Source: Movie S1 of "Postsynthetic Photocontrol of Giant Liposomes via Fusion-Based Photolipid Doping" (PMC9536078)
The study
The authors add azobenzene lipids (photolipids) to already formed giant unilamellar vesicles (GUVs) by mixing them with small photolipid vesicles, then test what light does to the membrane. These are synthetic vesicles; no cells are present.

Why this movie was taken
It shows a GUV (95 mol% DOPC, 5 mol% anionic lipid PA, originally without dye) after mixing with oppositely charged small vesicles (96 mol% azo-PC, 3 mol% cationic DOTAP, 1 mol% of the red dye lipid TexasRed-DHPE). azo-PC has one azobenzene tail. The single greyscale panel is epifluorescence (100x objective) of TexasRed, which arrives with the small vesicles. Printed labels give the illumination: green light (510-550 nm) drives azo-PC to trans, UV-A (330-385 nm) to cis. Both also excite the dye, UV-A only weakly. The paper refers to this movie for a 3D reconstruction from multiple 2D images, so focus may change; this is not certain. Frame interval and scale are not given.

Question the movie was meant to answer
How is the dye distributed over the GUV membrane, and does this differ between green and UV-A illumination?

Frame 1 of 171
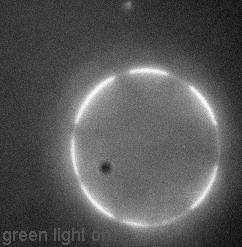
The membrane of this giant vesicle is laterally divided under green light, with its dye lipid crowded into some stretches and scarce in others. The vesicle began as a dye-free bilayer of fluid DOPC with anionic PA, and cationic DOTAP in the small vesicles drew them to its surface so that azo-PC and TexasRed-DHPE could be delivered, ideally by fusion. The smooth, continuous signal within each bright arc fits dye spread in the bilayer better than a crust of separate docked vesicles, though fine docking cannot be excluded.

In a fully mixed fluid membrane, diffusion would even out the dye. Instead, seven bright arcs alternate with dim gaps, several ending abruptly, and the arcs take up roughly 70% of the rim. This suggests coexisting lipid phases. Green light favours trans azo-PC, whose straight tail packs closely; trans-rich domains might exclude the bulky dye, but dye alone cannot identify each phase's lipids. The round black spot inside the outline is darker than the solution outside, so it is an optical blemish rather than dye-poor membrane. The outline stays smoothly rounded, so the domain boundaries are not visibly budding the membrane.

The experiment asks whether UV-A, by bending azo-PC into cis and loosening its packing, lets these regions mix.

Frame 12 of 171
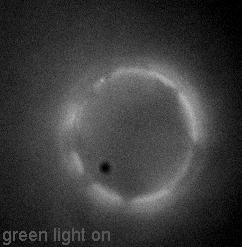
The membrane stays divided into dye-rich and dye-poor regions under continued green light, with no sign that its lipids are remixing. The dye-rich stretches hold similar positions at first, then change in position and length as the bright outline narrows and broad haze spreads outside it. That combination fits a focal plane leaving the vesicle's widest section and cutting the curved membrane nearer a pole, so the new pattern probably comes mostly from different patches entering focus. Domain drift or vesicle rotation could contribute. The smaller outline is therefore not good evidence that the vesicle shrank, and defocus, perhaps with bleaching, can explain the dimmer signal.

Gaps persist between the bright bands at these different outlines, suggesting that dye segregation extends over the vesicle surface.

The black spot stays fixed in the field while the vesicle drifts past it, as an optical blemish would, so it gives a fixed mark against which the vesicle's own movement can be judged.

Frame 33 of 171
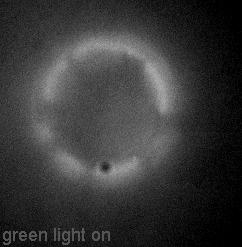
The dye-rich and dye-poor membrane regions hold together as stable domains under green light, and the view near a pole now shows their shape. As the focal plane goes deeper, a broad dye-rich patch appears face-on, its smoothly bowed edge meeting a darker area bordered by other dye-rich patches. The patch keeps this outline while the vesicle drifts. Dye therefore fills two-dimensional areas of membrane, rather than just marking the rim.

A rounded, sharp border is what line tension would produce where a fluid domain meets another phase, and it argues against scattered docked vesicles as the main source of signal. Whether the dark phase is fluid or gel-like, and whether it is rich in trans azo-PC, cannot be told from dye alone.

When focus returns toward the equator, the wide ring reappears with several arcs in nearly their former relative positions. This supports the view that the vesicle had not shrunk, and suggests that its domains neither mixed nor rotated much.

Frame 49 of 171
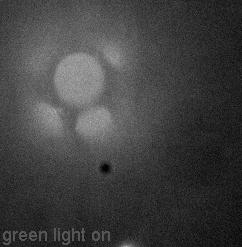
The membrane now proves to be a mosaic of separate, dye-rich discs set in a connected, dye-poor background. The focal plane crosses the equator, where the dye forms a thin, uneven ring, and then cuts probably the opposite hemisphere. Arcs broaden into patches there, and near the pole one almost circular disc comes into focus beside a smaller, less regular one and other patches seen obliquely. The arcs at the rim are therefore discs cut edge-on.

Line tension makes a fluid domain circular, because a circle has the shortest border for its area. The round disc thus favours fluid dye-rich domains; the surroundings could be liquid or gel-like, since shape alone does not settle this. The two neighbouring discs stay separate across a narrow dark gap and keep roughly constant sizes, so no coalescence is visible. Slow diffusion or repulsion, perhaps from charge or membrane bending, could keep them apart.

The fixed black spot now lies beyond the dye-rich patches, further supporting an optical blemish.

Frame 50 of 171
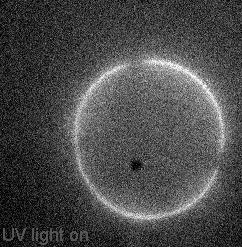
Under UV-A, the dye-rich membrane has become nearly continuous around the vesicle's equator, but the lipids have not fully mixed. The view jumps from the pole back to the equator, so the fair comparison is with the earlier green-light ring of the same width: its seven arcs, covering roughly 70% of the rim, are replaced by a rim more than 90% dye-rich and broken by only two short gaps. Weak dye excitation explains the grain but would not by itself fill gaps.

UV-A bends the azo-PC tail into cis, which packs poorly. Probably lipids from the dye-poor phase then dissolve into the fluid dye-rich phase and enlarge it, or dye-rich domains join. The sharp drop in signal at the gaps suggests surviving dye-poor domains, though one optical section cannot show their shape or how much dye-poor membrane lies elsewhere. The equator has the same width within about 1%, which favours the same vesicle, but the unknown time between the two views leaves room for coalescence or rotation.

The blemish has shifted in the field, as a changed crop or stage position would cause, so positions cannot be compared directly across the switch.

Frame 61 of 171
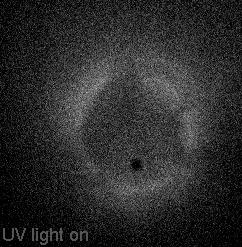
The membrane is still divided into dye-rich and dye-poor regions under UV-A, so switching azo-PC toward cis has not mixed its lipids. At the equator, the two gaps in the rim hold their places while focus is steady, as expected for surviving dye-poor domains. The ring then narrows, blurs and splits into several broad patches, with new dim stretches opening between them. Since this coincides with the loss of equatorial focus, the focal plane is most simply moving toward a pole and meeting other domains, rather than the vesicle shrinking or the membrane demixing anew.

The nearly closed equatorial ring thus did not represent the whole membrane: that section runs mostly through dye-rich patches, and more dye-poor membrane lies toward the pole. Cis azo-PC may still have shifted the balance between phases, or domains may have moved or merged between the two illuminations. Domain shapes are too blurred here to judge, so a face-on polar view is needed to compare with the round disc seen under green.

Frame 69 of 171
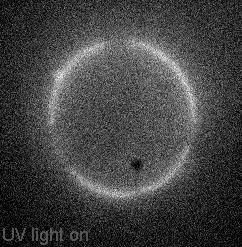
The membrane stays phase-separated under UV-A, and the whole vesicle keeps its size. Its outline shrinks to dim patches and then widens back to a sharp, full-sized ring, as expected if focus runs toward a pole and returns to the equator, so the earlier narrowing was indeed not shrinkage. Near the pole, a broad dye-rich patch with a blurred, bowed margin meets a dark area that borders a second patch, and the dark area is still there as focus reverses, so dye-poor membrane survives away from the rim as well.

The equator now shows three long dye-rich arcs separated by three gaps, the widest fading gradually at one end. Two gaps were seen earlier under UV-A, and further gaps open just off the equator, so a small focus difference could account for the extra one. Longer arcs than the seven under green would fit an expanded or merged dye-rich phase, perhaps because cis azo-PC packs less tightly, but they do not prove it.

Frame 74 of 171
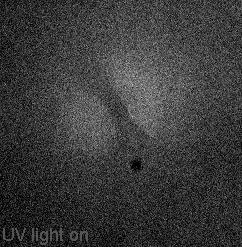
The membrane keeps separate dye-rich and dye-poor domains under UV-A, and the polar view now shows them face-on. As focus leaves the equator, the rim broadens into two large dye-rich patches. Near the pole these lie on either side of a narrow dye-poor strip, one with a rounded margin and the other with a long, nearly straight edge. The strip seems to narrow mainly because the focal plane reaches the membrane at the pole, so this is not evidence of domains approaching each other.

Line tension should round a small fluid domain, so the straighter edge probably belongs to a large domain seen only in part, although curvature, slow relaxation or a stiff dye-poor phase could also shape it. The two patches do not merge here.

At best focus, the equatorial ring was again almost closed, with the same two short gaps as at the start of this UV-A exposure and a small lower one appearing later; the third gap was therefore largely an off-equator feature. Little haze surrounds the narrowing rim here, unlike on the first UV-A side, so this is probably the hemisphere where green light showed separate round discs. Two broad patches in place of several discs fit larger dye-rich domains with cis azo-PC, if the vesicle has not rotated.

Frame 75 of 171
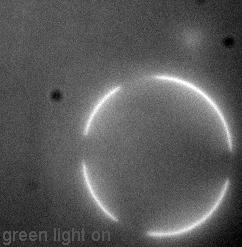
Back under green light, the membrane again shows clear segregation, with dye-poor stretches taking up roughly a quarter of the equatorial rim. Four dye-rich arcs, two long and two shorter, are separated by four gaps of similar width, whereas the best-focused UV-A ring was almost closed. Most arcs end abruptly, as domain boundaries would, while one fades gradually, probably because its boundary runs obliquely through the focal plane. Green excites TexasRed more strongly, which explains the brightness but not the gaps.

The equator has the same width as under UV-A within about 1%, which favours the same vesicle, and the change fits azo-PC returning to trans, packing more tightly and enlarging a phase that excludes the dye. However, the movie jumps from pole to equator and the field has shifted, so rotation or a slightly different section could contribute. The arcs are also fewer and longer than the initial seven, and the gaps darker, which could reflect domain merging and coarsening since then, but one section cannot show it. The rounded outline still gives no sign of budding.

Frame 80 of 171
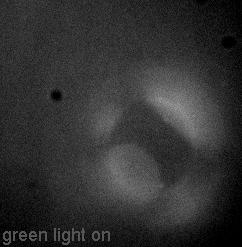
The dye-rich domains persist under green light, and toward the pole they appear as separate islands bordered by a broad, connected dye-poor phase. As focus leaves the equator, the rim arcs widen into patches and an oval domain comes into view face-on. It first appears inside the fading lower-left arc with a dim strip between them, so it is probably a separate domain nearer the pole. A circular domain would look oval like this when tilted on a sphere. The facing patch has a long, nearly straight edge, which a circular boundary would also give if seen edge-on. These shapes therefore fit rounded domains under line tension without a stiff dye-poor phase, though they do not exclude one.

Under UV-A, the last polar view also showed a rounded and a straight-edged patch, with only a narrow dark strip between them. That view is probably of the other hemisphere, however: here the narrowing rim is wrapped in broad haze, as on the first side scanned in both earlier exposures. The wider gap is therefore not evidence that the dye-poor phase grew when azo-PC returned to trans. No domains visibly merge or bud.

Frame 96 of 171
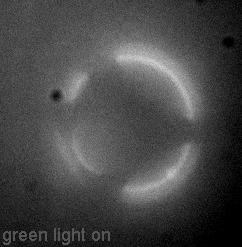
The vesicle keeps its separate dye-rich domains under green light, and three of the polar patches can now be followed to arcs of the rim. Focus dips slightly further toward the pole and then returns, and the patches reappear in the same arrangement, so little merging, remixing or rotation occurred during this scan. The upper and lower right patches keep nearly straight inner edges as their bright arcs sharpen. A round cap of fluid membrane seen from the side would have this outline, which supports line tension shaping the borders.

The oval domain does not simply turn into a rim arc. Its outer margin sharpens and moves outward as focus rises, and a second, blurred arc then appears outside it, with a dim strip between the two. Most simply, two neighbouring domains lie here, one nearer the pole and one nearer the equator, and the focal plane is crossing the dye-poor membrane between them. That makes at least five domains in this hemisphere and gives no evidence of a bud, although a bulge cannot be excluded. Small bright specks, one in the right-hand dye-poor gap and one on the lower right patch, may be docked vesicles or tiny domains.

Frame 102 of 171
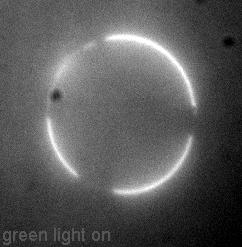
The domains stay separate under green light, and their different heights on the sphere now become clear as focus returns to the equator. Three arcs sharpen into a thin, rounded ring and keep their order and gaps, so no merging or rotation is visible. The short upper-left arc instead sharpens, then blurs as the plane moves on, so this domain probably lies mostly off the equator.

Between it and the long upper arc, a small bright segment appears, peaks, then lengthens and fades. A further small domain crossing focus best explains this; a docked vesicle is possible, but it lies along the rim. Its survival beside a large domain shows that coarsening is incomplete.

At the lower left, the inner margin, belonging to the oval domain near the pole, fades into haze while the outer arc brightens and sharpens on the rim. One arc thus replaces the other, as expected when focus passes from one domain to its neighbour across a narrow dye-poor strip. The two stay distinct, again without visible coalescence, and no bud or second membrane is needed to explain the double outline.

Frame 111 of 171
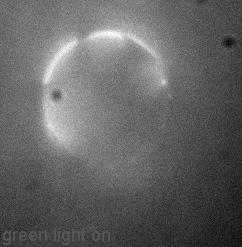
The dye-rich domains still have not mixed under green light, and focus passing through the equator into the opposite hemisphere shows that they are distributed differently there. The lower-right domain holds one continuous arc, then thins, breaks into pieces and is gone as the outline narrows. The plane has most likely crossed an uneven domain edge into dye-poor membrane, rather than the domain dissolving or splitting, since its neighbours persist. Before it goes, a short dye-rich spike points from this arc into the vesicle, strongest for a single frame: probably an inward tubule, a fold or a small vesicle attached inside, passing through focus. A bright speck at the break could be a tiny domain or a docked vesicle.

The lower-left domain instead broadens into a patch, so it extends past the equator. The long upper arc resolves into at least two stretches meeting at a faint notch, with another speck at its end.

Where the upper-left arc had blurred, a sharp one returns and lengthens: a second domain probably lies there, across a dye-poor strip. The vesicle also drifts relative to the fixed spots, so shrinkage is not implied.

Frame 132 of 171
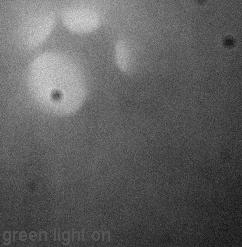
The vesicle's second hemisphere, under green light, is also a set of separate dye-rich domains in a connected dye-poor membrane. As focus moves toward this pole, the lower-left arc opens into one large, smooth, slightly oval disc. Its outer edge sharpens first and its inner edge later, as expected for a fluid domain lying tilted on a sphere and rounded by line tension. Three smaller patches fade near the pole and return in the same arrangement when focus reverses, so they neither dissolved nor merged, even across narrow gaps.

The long upper arc was more than one domain: its top part and its right end become separate patches, while the stretch between them drops out of focus. The speck at its right end was therefore probably the edge of the right patch.

Much of the lower and right side looks dye-poor, unlike the narrow strip seen under UV-A. That strip lay on the side whose rim carries little haze, as here, so the two views are probably of the same hemisphere. The difference fits a larger dye-excluding phase with trans azo-PC, although rotation in between is possible. The disc slides past the fixed dark spot, so the vesicle is drifting.

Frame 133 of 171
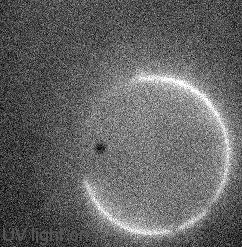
The membrane is reorganised again under UV-A but still not mixed: dye-rich membrane now forms one long arc around about three quarters of the equatorial rim, with a single wide dye-poor gap. Under green, the equator had several shorter arcs separated by multiple gaps. Fewer, longer arcs on both UV-A exposures make a reversible light effect more likely, although the jump from pole to equator leaves the section, rotation and elapsed time uncertain.

Probably, cis azo-PC loosens packing, so the dye-poor phase partly dissolves or softens and dye-rich domains can join; the merging itself was not seen. A faint step in the lower arc may mark two domains meeting at a narrow boundary.

My idea that UV-A shrinks the dye-poor phase is weakened, because this gap alone occupies about a quarter of the rim, as much as the four green-light gaps after the first switch back; fewer, larger domains are the safer reading.

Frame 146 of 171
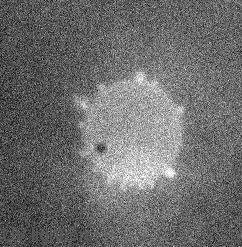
Under UV-A, dye occupies one broad, nearly continuous patch at this pole, with no dye-poor strip dividing it. As focus leaves the equator, the long rim arc separates into right and lower-left arcs. The lower-left one ends near the faint step I noted, so the arc was probably two domains, or one with an indented edge, and cannot be counted as a single merged domain.

The polar patch then sharpens and keeps nearly the same size, roughly three quarters of the vesicle's width. Its rim carries little haze as it narrows, which marks this as probably the same hemisphere that showed a smooth disc and separate smaller patches under green just before. One patch in place of several domains fits larger dye-rich areas under UV-A, as the two broad patches of the first UV-A exposure did, unless the vesicle rotated.

The patch's scalloped border, dotted with small bright bumps that hold their relative places, differs from those smooth discs. Cis azo-PC may lower line tension and so tolerate an irregular edge. UV-A is also known to raise the area of azo-PC membranes and produce buds (PMC10625111), so the bumps could be small buds. Attached vesicles could also roughen it, and a flattened zone stuck to the glass could pin it; if this is an adhesion zone, its edge need not be a phase boundary.

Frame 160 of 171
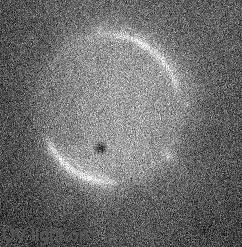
The membrane remains segregated under UV-A, with the polar patch keeping its scalloped outline. A fluid edge softened by low line tension should flicker, but these bumps keep their places, which weakens my low-tension explanation. Attached vesicles, small buds or a stiff surrounding phase could hold the edge in shape. One elongated projection beside the patch changes tilt and brightness while the border holds, so it is probably a flexible bud, tubule or tethered vesicle. The whole pattern drifts past the fixed dark spot, which makes pinning to the glass less likely, although stage motion is possible.

As focus returns toward the equator, the patch blurs and the upper-right and lower-left arcs sharpen, with dye-poor membrane filling more than half of this rim. Most simply, this section passes between domains that nearly met at the equator, rather than the lipids having demixed anew. Dye-poor membrane is therefore still extensive with cis azo-PC, and my inference of broader dye coverage under UV-A depends strongly on focal height.

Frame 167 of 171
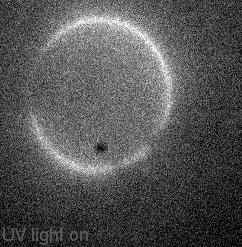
Under UV-A the dye-rich membrane remains as several domains that lie close together near the equator without having joined. As focus moves toward the widest section, the upper-right arc extends over the top and down the right side, and a third arc emerges between it and the lower-left one. Diffusing lipids could not easily fill so much rim while the other borders stayed sharp, so the focal plane has most likely reached domains already there.

The speck on the lower right brightens, then gives way to the end of this third arc, so it was probably the domain's edge or a small attached bump. A slightly offset notch persists where the third arc meets the lower-left one. My long arc on the second UV-A exposure was therefore probably at least three neighbouring domains, which weakens my case for light-driven joining. Cis azo-PC may still bring domains closer or enlarge them, but a wide dye-poor gap remains on the left. The vesicle drifts past the fixed dark spot without clearly changing size.

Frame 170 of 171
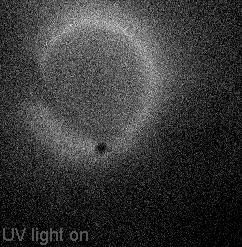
The dye-rich membrane stays segregated to the end of this UV-A exposure, and domains that looked separate may be connected above or below the equator. As focus passes the widest section, the outline narrows and the small gap on the lower right fills in, joining the upper-right and third arcs. Since the whole ring blurs at the same time, the plane has probably reached dye-rich membrane bridging them, rather than two domains fusing. My count of at least three domains was therefore unsafe: these two could be one domain with an indented edge.

The upper arc keeps a sharp inner edge as it moves inward, so that domain probably continues into the next hemisphere. The lower-left one only broadens into haze outside the narrowed ring, suggesting it ends nearer the equator. The left gap persists as dye-poor membrane.

Overall, dye is uneven under both lights. At full equatorial width, UV-A sections show fewer gaps and longer dye-rich stretches than the green sections before them, fitting looser packing by cis azo-PC. The dye-rich share of the rim, however, rose clearly only in the first UV-A exposure, and rotation or elapsed time between exposures leaves the cause unproven.

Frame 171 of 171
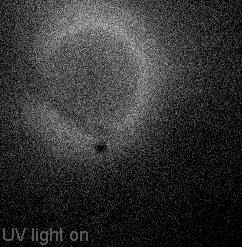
The membrane shows no new mixing, merging or budding in this last step under UV-A. The ring narrows slightly and blurs further while its dye-rich stretches keep their order and the left side stays dye-poor, so the focal plane is most simply still leaving the equator. A real loss of segregation would have raised the signal in the left gap as the arcs dimmed, and it does not.

The upper arc loses the crisp inner edge it had, and the lower-left one shifts a little inward with it, so my contrast between one domain continuing into the next hemisphere and the other ending near the equator is no longer well supported.

The movie ends before this pole comes into focus, so the domains' shapes there, and whether the right-hand stretches are one domain, stay unresolved. Dye-poor membrane thus survives with UV-A on; cis azo-PC may rearrange the phases, but it does not visibly abolish them here.

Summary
Lipids delivered by charge-driven docking of small vesicles, ideally followed by fusion, form a laterally divided membrane in which TexasRed-DHPE crowds into some domains and is scarce in others. Times are frame numbers, because no interval is given.

Under green light (1–49), seven dye-rich arcs lie along the equator, and near a pole they appear as separate, rounded discs, as line tension would shape fluid domains. Under UV-A (50–74), the best-focused equator is nearly closed, with two short gaps, and the pole shows two broad patches divided by a dye-poor strip. Back under green (75–132), four wide gaps return, with separate domains in a connected dye-poor phase. In the second UV-A exposure (133–171), long dye-rich stretches border one wide dye-poor gap, and one pole carries a single broad patch.

Within each exposure, the changes mostly fit focus moving through a stable pattern, with drift; no mixing or fusion was seen directly. The equator keeps the same width within about 1% across switches, which favours a single vesicle. Probably trans azo-PC packs tightly into a dye-excluding phase that cis azo-PC loosens, but dye alone cannot identify the lipids.

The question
The movie answers this partly. It clearly shows that the dye is uneven over the membrane under both lights: as arcs at the equator (1, 75, 133) and as patches near the poles (49, 74, 132, 146). UV-A therefore does not visibly abolish segregation.

The lights differ mainly in domain number and size. At full equatorial width, main gaps number seven under green (1), two under UV-A (50), four under green (75) and one under UV-A (133). The dye-rich share of the rim was about 70%, more than 90%, 73% and about 73%, so it rose only in the first cycle. Haze around the narrowing rim identifies one hemisphere seen under all four illuminations: separate discs under green (49), two broad patches under UV-A (74), separate discs again (132), then one broad patch (146). This repeated alternation supports a reversible coarsening by UV-A, with moderate confidence. The switches themselves are cut out, rotation is possible, and the last patch may be an adhesion zone, so total domain area still needs matched stacks with continuous recording.

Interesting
1. Dye-poor membrane survives UV-A. Incomplete switching, or a phase held together by PA–DOTAP pairing rather than by azo-PC, could explain this. In other movies of this study, a charge-doped dazo-PC vesicle and a red-azo-PC vesicle have continuous rims, so charge pairing alone may not be enough, although composition differs. Survival is well supported; the cause is a guess. Test vesicles lacking azo-PC, or lacking the charged lipids, across UV-A doses and temperatures.

2. Several dye-rich domains remain separate across narrow gaps (49, 96, 132). A stiff surrounding phase, charge or membrane bending might slow coarsening, although the movie may simply be too short. I am confident that no merging is visible, but not why. Photobleaching recovery in each phase, varied salt and a timed series at fixed focus would help.

3. One polar patch under UV-A has a scalloped border with steady bumps and a neighbouring projection that changes tilt (139–157). Buds or a tubule could store extra area from bulkier cis azo-PC, as UV makes buds in other azo-PC vesicles (PMC10625111), but attached vesicles are equally possible. A short inward spike also appears under green (105–107), so such structures are not unique to UV-A. Confidence is low. Confocal stacks before and after switching, at controlled membrane tension, with differently labelled GUV and small-vesicle lipids, could distinguish them.

